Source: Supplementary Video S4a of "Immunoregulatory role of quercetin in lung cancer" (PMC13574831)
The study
The authors test what quercetin, a plant flavonoid, does to lung cancer cells in culture, in mice and in cultured lung slices. Among other assays, they scratch layers of two human lung cancer lines, A549 (adenocarcinoma) and H520 (squamous cell carcinoma), and film the gap.

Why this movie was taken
It is one of three repeats of the H520 scratch assay with 50 µM quercetin; control H520 cells were filmed separately. Cells were grown in a 24-well plate, treated with mitomycin C (which blocks cell division) for an hour, scratched once horizontally with a 100 µl pipette tip, washed, and given medium with quercetin just before filming. Phase contrast, no fluorescent marker, single panel: the smooth horizontal band is the scratch, with cell layers above and below. One image every 20 min for about 20 h (62 frames). No clock or scale bar is visible in the first and last frames.

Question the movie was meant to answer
How do the edges of the scratch and the cells around it behave over about 20 h in the presence of quercetin?

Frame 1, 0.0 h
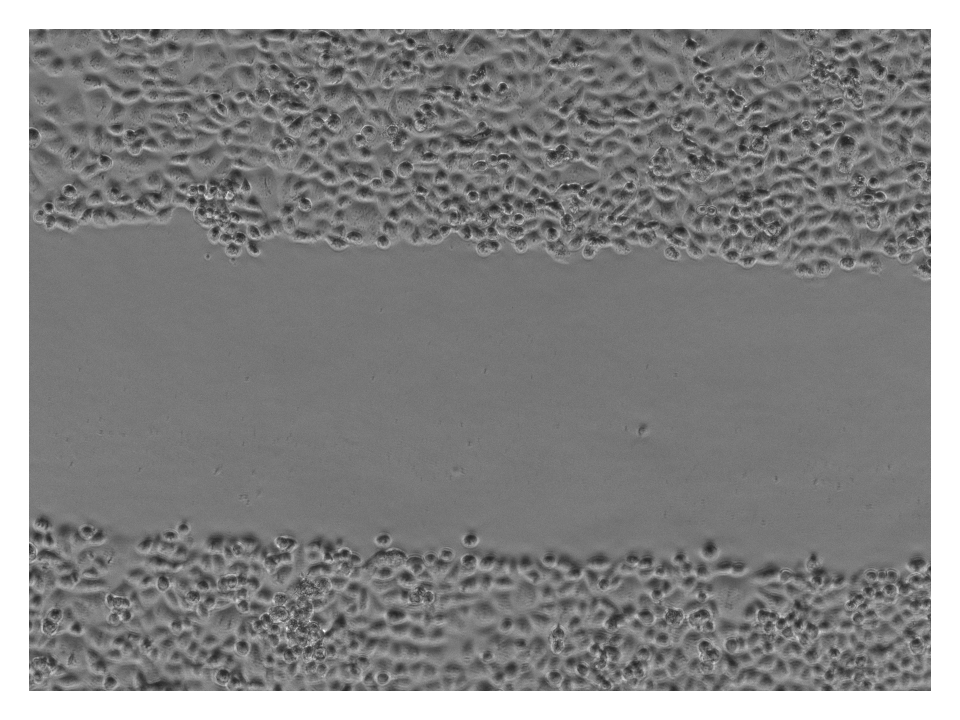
H520 squamous carcinoma cells form two packed epithelial sheets, held together by cell–cell junctions and anchored to the plastic by integrin adhesions, on either side of a strip that the pipette tip has stripped bare. In epithelial sheets generally, losing neighbours releases edge cells from contact inhibition: Rac-driven actin pushes lamellipodia onto the free surface, new adhesions grip it, and junctions transmit the pull to the rows behind. Mitomycin C should block division, so any closure here should come mainly from spreading and migration. Quercetin, reported in other cells to inhibit PI3K and other kinases that support motility, may slow that programme; judging its effect requires the separately filmed control.

At this moment the sheets are freshly wounded and have not begun to move. Most cells behind the margins are flattened in a tight cobblestone, but many at both edges are compact and rounded, with no clear lamellipodia reaching into the gap, as expected if the scratch tore their contacts and made them retract. A few round cells sit loosely along the lower margin, probably dislodged. Clusters of round, refractile cells lie on both sheets; they could be piled-up living cells, or dying or detached ones, and shape alone cannot decide. Quercetin has only just been added, so this state probably reflects culture and scratching rather than the drug.

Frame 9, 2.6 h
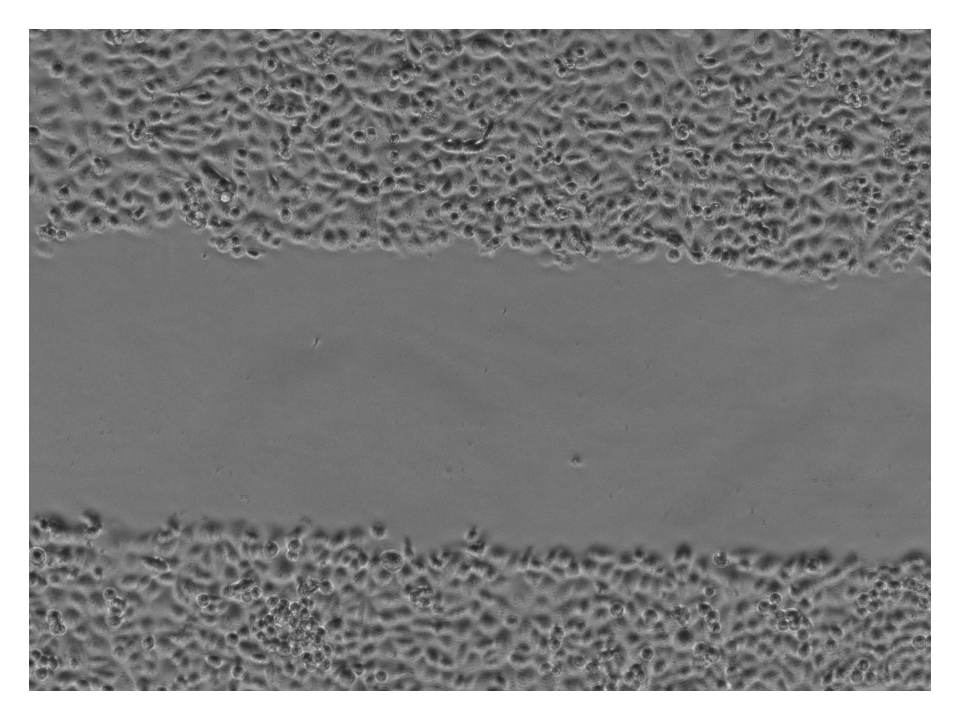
Both H520 sheets have begun to close the gap, but only slightly: after about 40 min with almost no movement, the gap narrows steadily and has lost about 5% of its width by 2.6 h. Each margin has crept forward by roughly a quarter to a third of a cell width, unevenly. The pause is probably recovery from the scratch, with edge cells re-gripping the plastic and rebuilding actin before they pull. Fewer edge cells on the upper sheet look like separate beads; they now form a more continuous border, consistent with re-spreading. Broad lamellipodia are hard to make out, except at one end of the upper border, where a faint thin veil extends ahead of the cells.

Some round cells along the lower margin, which I called probably dislodged, stay put while the front draws level with them, so these were attached. Behind that margin, neighbours encroach on a sparse, smooth patch, so movement also goes into redistributing cells within the sheet. No leader-led fingers have formed, and round clusters persist on both sheets. This pace could reflect an intrinsically slow line, mitomycin C or quercetin; this movie alone cannot separate them.

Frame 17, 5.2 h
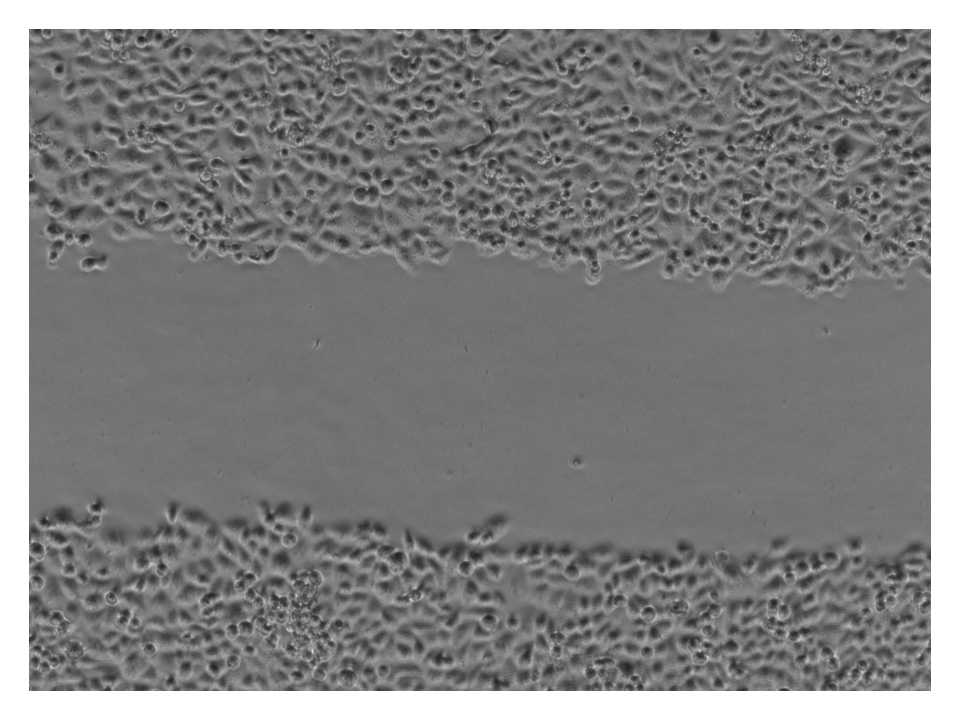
The H520 edge cells are now probing the bare plastic one by one or in small groups, while the sheets behind them follow slowly: each margin again gains less than half a cell width. Both outlines have become ragged. Along the lower margin single cells tilt or stretch out of the row, and one pair extends obliquely over the gap. Several upper-edge cells look flatter and more angular, as if re-adhering and polarising.

At one end of the upper margin, a small cluster pushes out by about 3.3 h, led by a cell with a thin veil at its front. By about 4.3 h this front cell has separated from its rounded companions, which stay near the border, and by 5.2 h it has drawn out into a two-lobed shape and shifted sideways; it could still be a tight pair. This suggests that adhesion to neighbours is weak there, so a motile cell leaves without towing the sheet. Poor cell–cell coupling could explain this, but so could the line itself; quercetin's share remains unknown without the control. The round clusters persist, so their viability is still unresolved.

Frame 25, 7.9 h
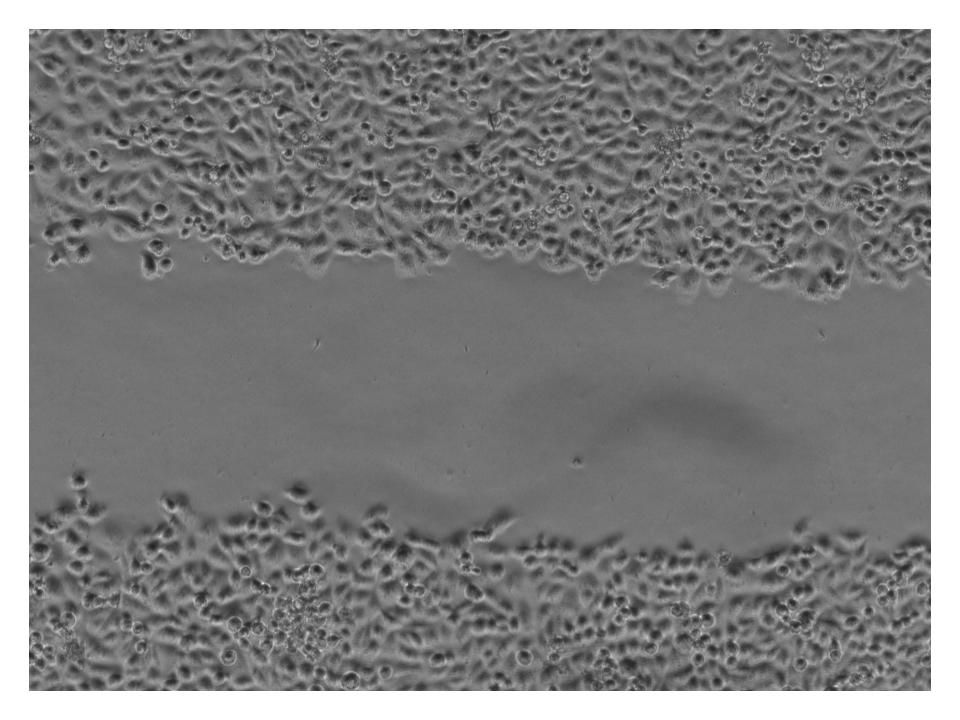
The H520 front advances slowly, by about a quarter of a cell width per margin, while individual edge cells move much further. The cell that left the upper border crawls sideways along it for about three cell widths, alternately stretching and rounding. From about 5.6 h a second small group of rounded cells leaves the border ahead of it, and by 7.5 to 7.9 h they meet, forming a loose island just beyond the margin. These cells can move and re-associate, but gain little ground across the gap.

Along the lower margin, one half grows more uneven as rounded cells push forward in short chains, the furthest by one to two cell widths; the other half gains less than one. The oblique pair has stayed put, so its extension did not become a leader. On the upper edge several cells now spread thin, pale fans onto the plastic, probably lamellipodia, so edge protrusion is not abolished. Within the lower sheet, a rounded cell splits at about 5.6 h into two round bodies that stay round, either a division despite mitomycin C or early fragmentation. Weak traction, unstable polarity or loose junctions could each limit the advance; quercetin's contribution remains untested here. The drifting shadow in the gap is out of focus, not cells migrating in.

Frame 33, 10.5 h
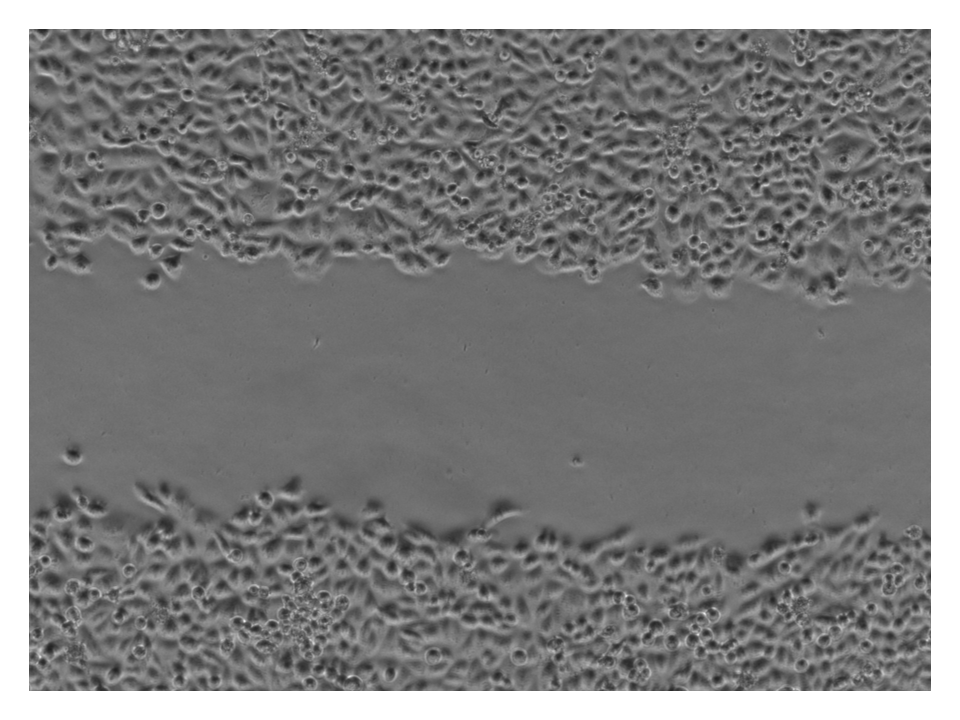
The H520 sheets keep closing the gap at a slow, even pace: over 2.6 h both margins gain well under a cell width, together about 5% of the starting gap, while individual edge cells keep changing shape and exchanging neighbours. Along the lower margin, the furthest cell of one short chain breaks away by about 8.5 h and moves roughly one cell width into the gap, still rounded, as the cells behind it stay near the row. It could be crawling on a weakly gripped contact or simply loosening from the plastic; its round shape does not show strong traction.

On the upper side, the loose island spreads out and its rear cells link up with the border again by about 10.5 h, leaving one rounded cell in front. Cells that detach can therefore rejoin the sheet, which advances the border locally. The front cell of the oblique pair curves and turns more parallel to the margin with almost no net advance, and nearby edge cells elongate obliquely. On the upper edge, several pale fans persist for hours, and the cells bearing them gain only a fraction of a cell width. Protrusion is therefore present but yields slow progress; whether quercetin limits it needs the control.

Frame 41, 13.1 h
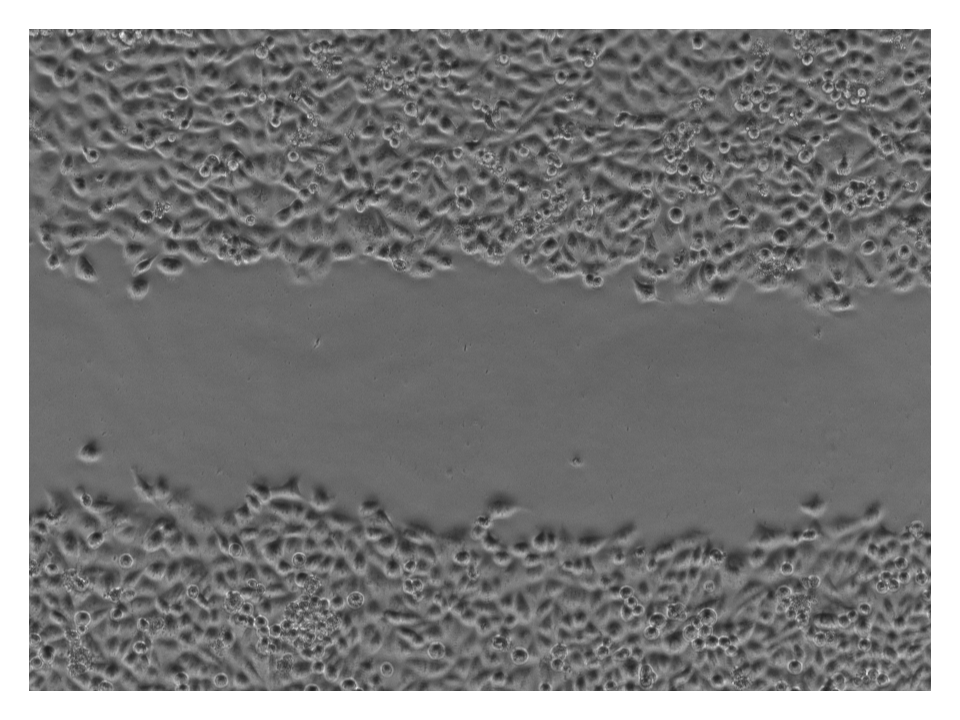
The H520 edge cells keep changing shape while their sheets creep forward at the same slow pace: each margin gains about 0.3 cell widths over this interval. The cell that broke away from the lower sheet moves a little under one cell width, mainly parallel to the margin, and becomes broader and more angular. This favours crawling on a real adhesion over the simple loosening I left open earlier, although its path does not lead steadily across the gap.

The front cell of the oblique pair keeps its place and its curved, margin-parallel shape, with a thin tail at its free end; the rounded cells behind it rearrange. Elsewhere on the lower edge, one cell sends a thin process over the plastic, and a bulging group aligns along a smooth arc, perhaps sharing tension through junctions. On the upper edge, several cells become elongated or pointed.

Behind the upper border, a rounded cell breaks up between about 12.1 and 12.8 h into a cluster of small blebs that does not re-spread by 13.1 h, as expected for apoptotic death. At least some of the rounded cells on these sheets are therefore dying, while edge cells stay motile. Quercetin's role in either still needs the control.

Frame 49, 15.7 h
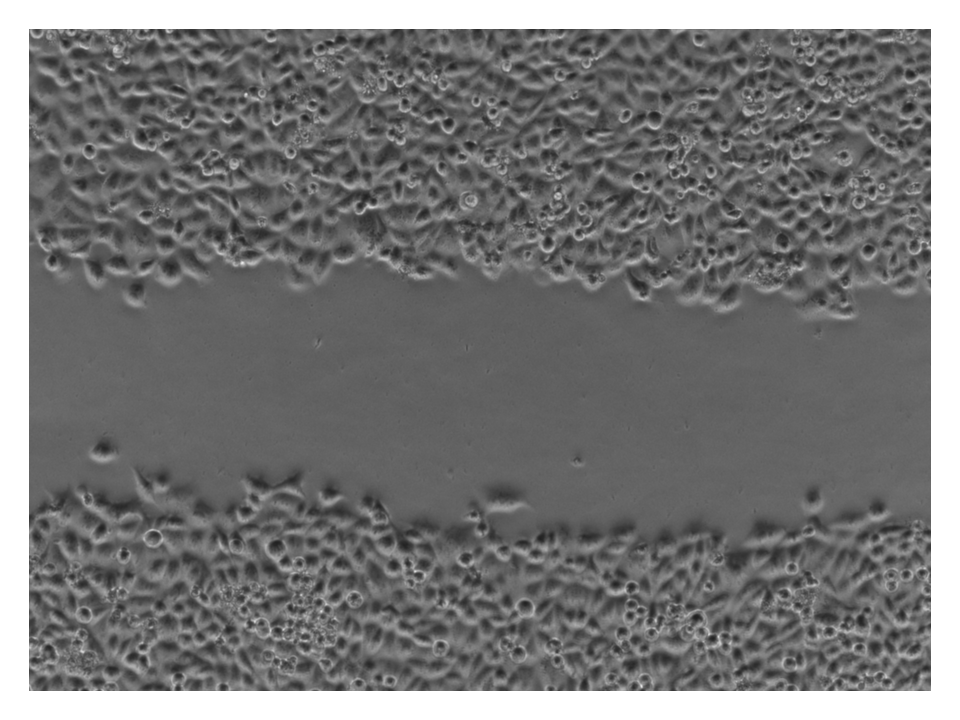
Many H520 edge cells, most clearly on the lower margin, now lie along the margin rather than across the gap, yet the border still creeps forward at its usual slow pace, each margin gaining about a quarter of a cell width. The oblique pair's front cell flattens into a tapered shape parallel to the lower edge, scarcely changing position. Its contact with the rounded cells behind has thinned and may be parting. It stays anchored but has not become a forward-directed front. The breakaway cell creeps about half a cell width along the margin, as before.

Edge cells on the bulging lower group draw out sharper corners with a concave edge between them, a shape that probably reflects contractile tension pulling against fixed adhesions. On the upper edge, neighbours align and fill a notch, and several broad cells still face the gap.

Within the lower sheet, one cell rounds up at about 14.4 h and stays round without dividing through 15.7 h. That could be mitotic entry despite mitomycin C, or loss of adhesion before death; quercetin's part is untested here.

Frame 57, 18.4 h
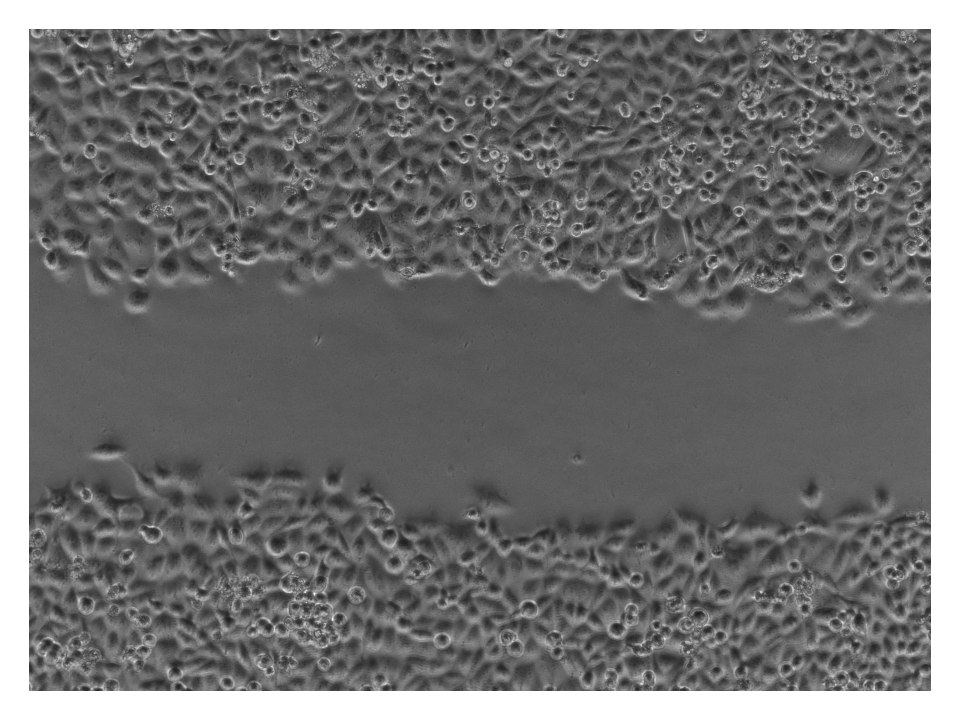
The H520 edge cells keep flattening along the margin while the border advances: most of it still gains well under a cell width, but the gap loses about 6% of its starting width in 2.6 h, one of its faster stretches. Flattening along the edge therefore does not stop the sheets from moving. The breakaway cell lengthens into a low lens parallel to the edge but barely travels, which strengthens the case for real adhesion without forward traction. Behind it, an edge cell's thin process lengthens and by about 17 h appears to reach it, bridging the cell to its sheet, though phase contrast cannot prove a junction. The bulging lower group loses its sharp corners and concave edge by about 17 h and settles into a flat row, perhaps as local tension evens out. The oblique pair's front cell shortens and tilts back toward the sheet.

The cell that rounded at 14.4 h has still not divided after about 4 h, and carries small outward bulges at several times. This argues against ordinary mitosis, leaving arrested mitosis or blebbing before death.

In the upper sheet, a smooth patch widens between cells, either an opening or a very flat cell. Quercetin's part in any of this remains untested here.

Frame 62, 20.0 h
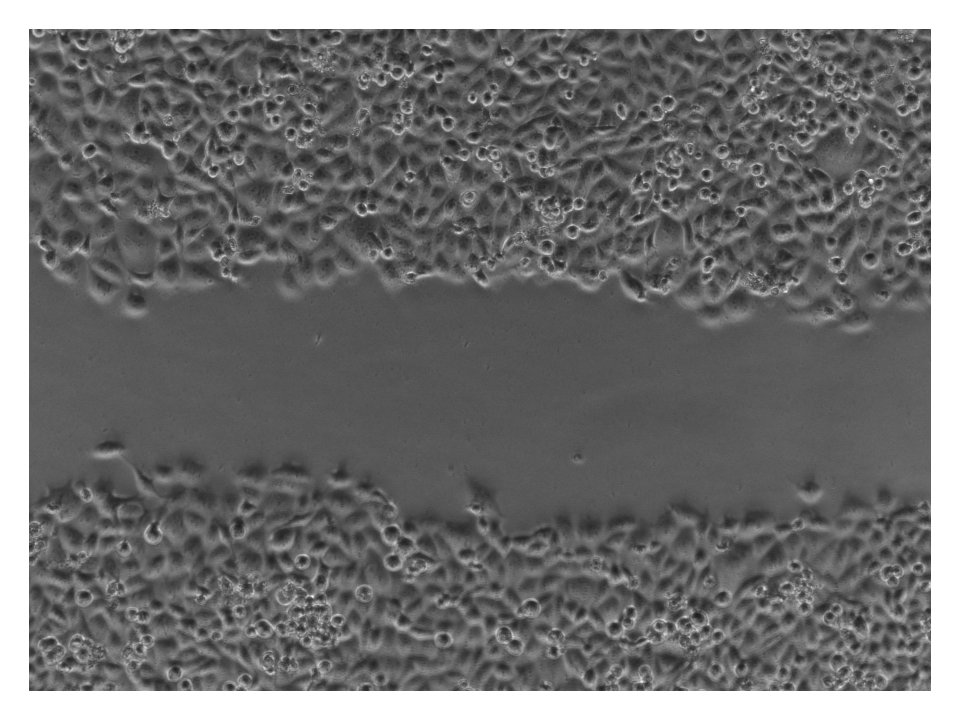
Over these last 1.6 h the H520 edge cells mostly hold their positions, and the sheets finish with the gap still largely bare. At one end of the lower margin, row cells draw closer to a protruding rounded cell, making it less prominent, while another rounded cell nearby stays ahead of the row and hardly moves. Catching up of this kind smooths the border without carrying the front far. The breakaway cell remains a low lens, still joined to the cell behind by the thin process. The contact could tether the two, but neither visibly pulls the other.

Smooth, broad areas stand out among upper-sheet cells near the margin, probably very flat cells or small openings, so the sheet interior is still rearranging.

Over the whole 20 h, these cells kept adhering, protruding and changing shape without building durable leader-led fingers, yet the small steps added up to a slow, sustained advance: each margin gained a little over two cell widths and the gap narrowed by nearly two fifths. Weak coupling of protrusion to collective traction could explain the slow pace, but traction was not measured. Quercetin, mitomycin C or the line itself could contribute, and this movie alone cannot separate them.

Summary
H520 squamous carcinoma sheets close a wound when edge cells protrude, grip the plastic and pass tension through junctions. With mitomycin C present, spreading and migration should do most of the work. At 0 h, many edge cells were rounded; by 5.2 h, many had re-spread and the borders were ragged. One upper-edge cell pushed out with a small cluster by 3.3 h, separated by 4.3 h, crawled along the border, met a second group that had left it, and the resulting island linked back to the sheet by 10.5 h. A lower-edge cell broke away by about 8.5 h, then moved mainly along the margin, and from about 17 h a thin process bridged it to its sheet. Rounded cells in the sheets blebbed and, in at least one case near 12.5 h, broke up. After a pause of about 40 min, the gap narrowed at a nearly constant rate, by nearly two fifths in 20 h, each margin gaining a little over two cell widths. The advance was slow and uneven but sustained, without durable leader-led fingers, and the gap stayed open.

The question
In quercetin, both edges crept inward over 20 h but left most of the scratch bare. Edge cells stayed adherent and motile, repeatedly changing shape, while the sheets followed slowly. The frames at 0, 5.2, 10.5, 15.7 and 20.0 h show this clearly. The companion movies give the comparison this one lacks: the three H520 controls lost about 93 to 99% of the open area, against about 38, 42 and 62% in the three quercetin repeats, this movie being the slowest. By about 10 h the losses were already about 43 to 57% and 20 to 33%. Closure was therefore slower with quercetin in every repeat. If controls received the same mitomycin C, neither it nor the line alone explains the difference. Three wells per group is few. In a control examined closely, the edge was also ragged, with stretched cells lying along it and lone cells in the gap, so those features are not peculiar to quercetin. Poor coupling of protrusion to traction is my interpretation, since no force, junction or adhesion was measured.

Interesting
First, some upper-sheet cells look much broader and flatter by 20 h, and a rough count of cell bodies per area fell by about a tenth, so spreading may account for part of the closure. I am fairly sure of the flattening, less sure of its contribution, and some patches could be openings. Membrane labelling, segmentation and nuclear tracking would separate cell area growth from migration.

Second, edge cells on the lower margin increasingly lie along it from about 8 h, yet the closure rate does not fall until perhaps the last 1.6 h. Unstable front–rear polarity, or tethering of leavers, could limit speed without stopping the sheet. I am confident of the steady rate, fairly sure of the orientation, and unsure whether the process makes a true contact. Actin and E-cadherin imaging, traction microscopy and laser cutting of the process could test this.

Third, rounded cells meet different fates. One broke up near 12.5 h, probably dying; one split into two round bodies near 5.6 h; and one rounded at 14.4 h and about 4 h later had still not divided and bore bulges. For that last cell, mitotic arrest or blebbing before death are both possible; I cannot choose. Whether quercetin, mitomycin C or crowding drives these fates is open. Histone and caspase reporters, with quercetin and mitomycin C given separately and together, would tell.

